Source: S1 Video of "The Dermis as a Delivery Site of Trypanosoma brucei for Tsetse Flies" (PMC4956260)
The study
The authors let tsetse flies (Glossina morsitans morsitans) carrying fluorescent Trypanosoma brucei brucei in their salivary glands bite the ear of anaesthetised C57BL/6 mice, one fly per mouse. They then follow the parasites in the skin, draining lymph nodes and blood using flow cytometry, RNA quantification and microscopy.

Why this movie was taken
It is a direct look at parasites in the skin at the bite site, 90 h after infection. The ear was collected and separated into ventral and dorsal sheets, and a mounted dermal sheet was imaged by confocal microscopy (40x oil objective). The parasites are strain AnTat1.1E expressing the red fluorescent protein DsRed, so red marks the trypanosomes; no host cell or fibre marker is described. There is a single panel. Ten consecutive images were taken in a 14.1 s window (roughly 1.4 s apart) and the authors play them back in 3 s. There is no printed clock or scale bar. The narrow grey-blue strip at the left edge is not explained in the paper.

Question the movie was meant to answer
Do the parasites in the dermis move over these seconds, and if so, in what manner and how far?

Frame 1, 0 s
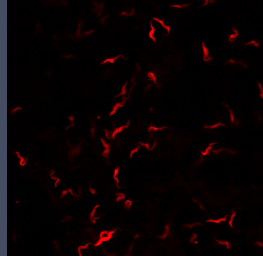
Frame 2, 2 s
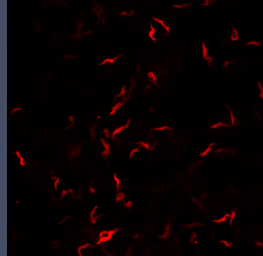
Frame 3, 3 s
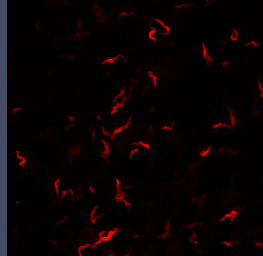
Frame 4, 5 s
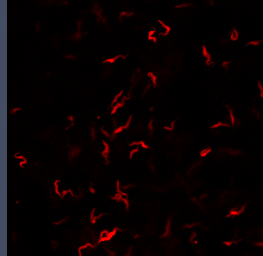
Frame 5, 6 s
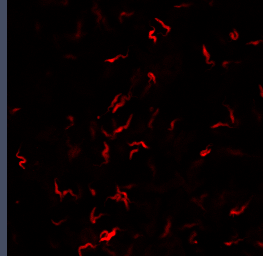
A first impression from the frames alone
Parasites shuttle out and back along the same path, with whole-cell backward displacement. Seen: the lower-left cell slides about half a body length broad end first until it touches a neighbour (about 6 s), then withdraws slender end first through the same bend. A near-centre cell advances by 8-9 s and is almost back by 14 s. Both ends move, so simple unbending is a poor explanation. Known: T. brucei usually swims flagellar tip first, and reversal has been reported in crowded or collagen settings. Inference: in real dermis the cells may switch beat direction to escape dead ends. The background does not describe this.

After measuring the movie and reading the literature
Skin trypanosomes slide back and forth in place
In this movie of infected mouse skin, one parasite clearly slides by more than half its visible length along a bent path and then back again, but the paper already describes back-and-forth movement of this kind, and backward swimming in tight spaces was known before.

What cannot be tested comes first. The reader suggested that parasites in skin switch flagellar beat direction to leave dead ends. Frames 1.4 s apart cannot show the beat, and the movie has no marker for the flagellum, for the posterior end or for fibres, and no depth stack. The cause therefore stays open.

What is seen is narrower. I followed four candidate cells; one is a clean case. The lower-left parasite (A) slides towards its neighbour for about 6 s and then returns. Both ends travel 13-15 pixels out and come back, with a visible length of about 20 pixels; its centroid along the path goes 23.7, 33.2, 23.1. It passes in both directions round a bend that stays in place, as if in a channel. A second cell (B) goes out and back with no visible neighbour, but its seven-fold brightness change shows movement in depth. A third (D) partly folds while overlapping another cell. The near-centre cell beside the swimmer's track (C) does not return.

Several measurements cut against a strong reading. A's summed signal varies 1.4-1.9-fold. Its ends are both 2-3 pixels wide, so calling one 'broad' rests on brightness and appearance. A and B turn at about the same time, and the neighbour's faint tail lengthens then too. Yet image drift is at most 0.1 pixel, static objects show no mid-movie peak, and the field as a whole does not go out and back. An automatic census found no further clean shuttle, but it also missed A and B, so it yields no rate.

Constrained swimming with a posterior-first leg is the likeliest account. T. brucei swims backward in narrow pillars and collagen by reversing its beat. Passive recoil on one leg remains possible. The neighbour is an unlikely trigger.

The behaviour is not new. The legend of this very movie says the parasites 'display a typical anterior-posterior movement consistent with a physical constraint inside the dermis', and the Results tie this to entanglement, shown by electron microscopy. The other figures viewed do not show motion. Trap escape by reversal was proposed in 2012 and repeated for fly tissue; reversal is also known in blood films and, for a related species, in fish fins, and has been invoked for mouse dermis.

What remains is a measured distance and timing for one cell. Filming ears at 100 frames per second or faster with fibres visible would test the cause.

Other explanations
1) Tilt or movement in depth, so that the visible part slides. For: no z-stack; signal changes 1.4-1.9-fold in A and about 7-fold in B. Against for A: similar visible length throughout, both ends narrow and sharp, in-plane shape changes. Main cause for A 0.08; material for B 0.5.
2) Field-wide drift or focus change. For: A and B both turn at frames 5-6; the neighbour's faint tail lengthens and its signal rises (2768 -> 3642 -> 2879), and a cell holding position also reaches furthest about frame 7. Against: drift at most 0.1 px; small static objects show no mid-movie peak (763-906 and 743-828); frame pairs symmetric about mid-movie are no more alike than lag-matched pairs (0.62 v 0.61; 0.84-0.88 v 0.84-0.87). 0.04. A local deformation confined to the lower left is not fully excluded.
3) Bending with one end fixed. A 0.04, since both ends move 13-15 px; C about 0.8, fits front shortening.
4) Two cells confused. A and its neighbour overlap in frames 4-6 but are separate before and after. 0.03.
5) Passive recoil of tissue or of a tethered flagellum on one leg, without beat reversal. Neither shown nor excluded. 0.25 as driver of one leg.

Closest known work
Nearest: PMC4956260 itself (opened by keyword), same movie, back-and-forth movement under constraint already stated, unmeasured. For the mechanism, PMC3499580 (opened): about half of persistent T. brucei swimmers go backward in narrow pillars and collagen by reversed beat, proposed as escape from traps; in vitro, high speed.
PMC4752354 (opened): T. brucei and other species reverse beat by beat in wet blood films, sometimes without an obstacle.
PMC5570225 (opened): reversal and backing out of traps in confined tsetse tissue, with 'escape from dead ends'; fly, not skin.
PMC6759355 (opened): T. carassii swims forward and backward in compact zebrafish fins in vivo; other species.
PMC6767366 (opened): cites beat reversal to explain motility in mouse dermis.
PMC5065312 (opened) and PMC10667367 (opened): motile T. brucei in mouse dermis and artificial skin; no reversal in the passages read.
PMC10745224 (search result only): microfluidic traps.
Left as new: only the distance and timing for one cell.

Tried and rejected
Field-wide out-and-back movement: lag-matched correlations found none, while local recurrence ranked A's region second of 34. Near-centre cell C returning: rejected. Neighbour contact as a necessary trigger: weakened by B, though B is itself confounded by depth. Automatic census to get a rate: failed its positive control because A merges and B is too dim, so unused as a rate; it gave no further clean case. Width profile to identify the posterior end and to test tilt: ends not distinguishable at 2-3 px; no strong blur seen. Top recurrence spot (x 227, y 244): one end moves 11 px, the other under 4, so reshaping, not a shuttle. Two punctum windows in a check were misplaced or contaminated and were dropped; one other was re-measured with a tighter window in a check. Distances are in pixels because no scale is given.

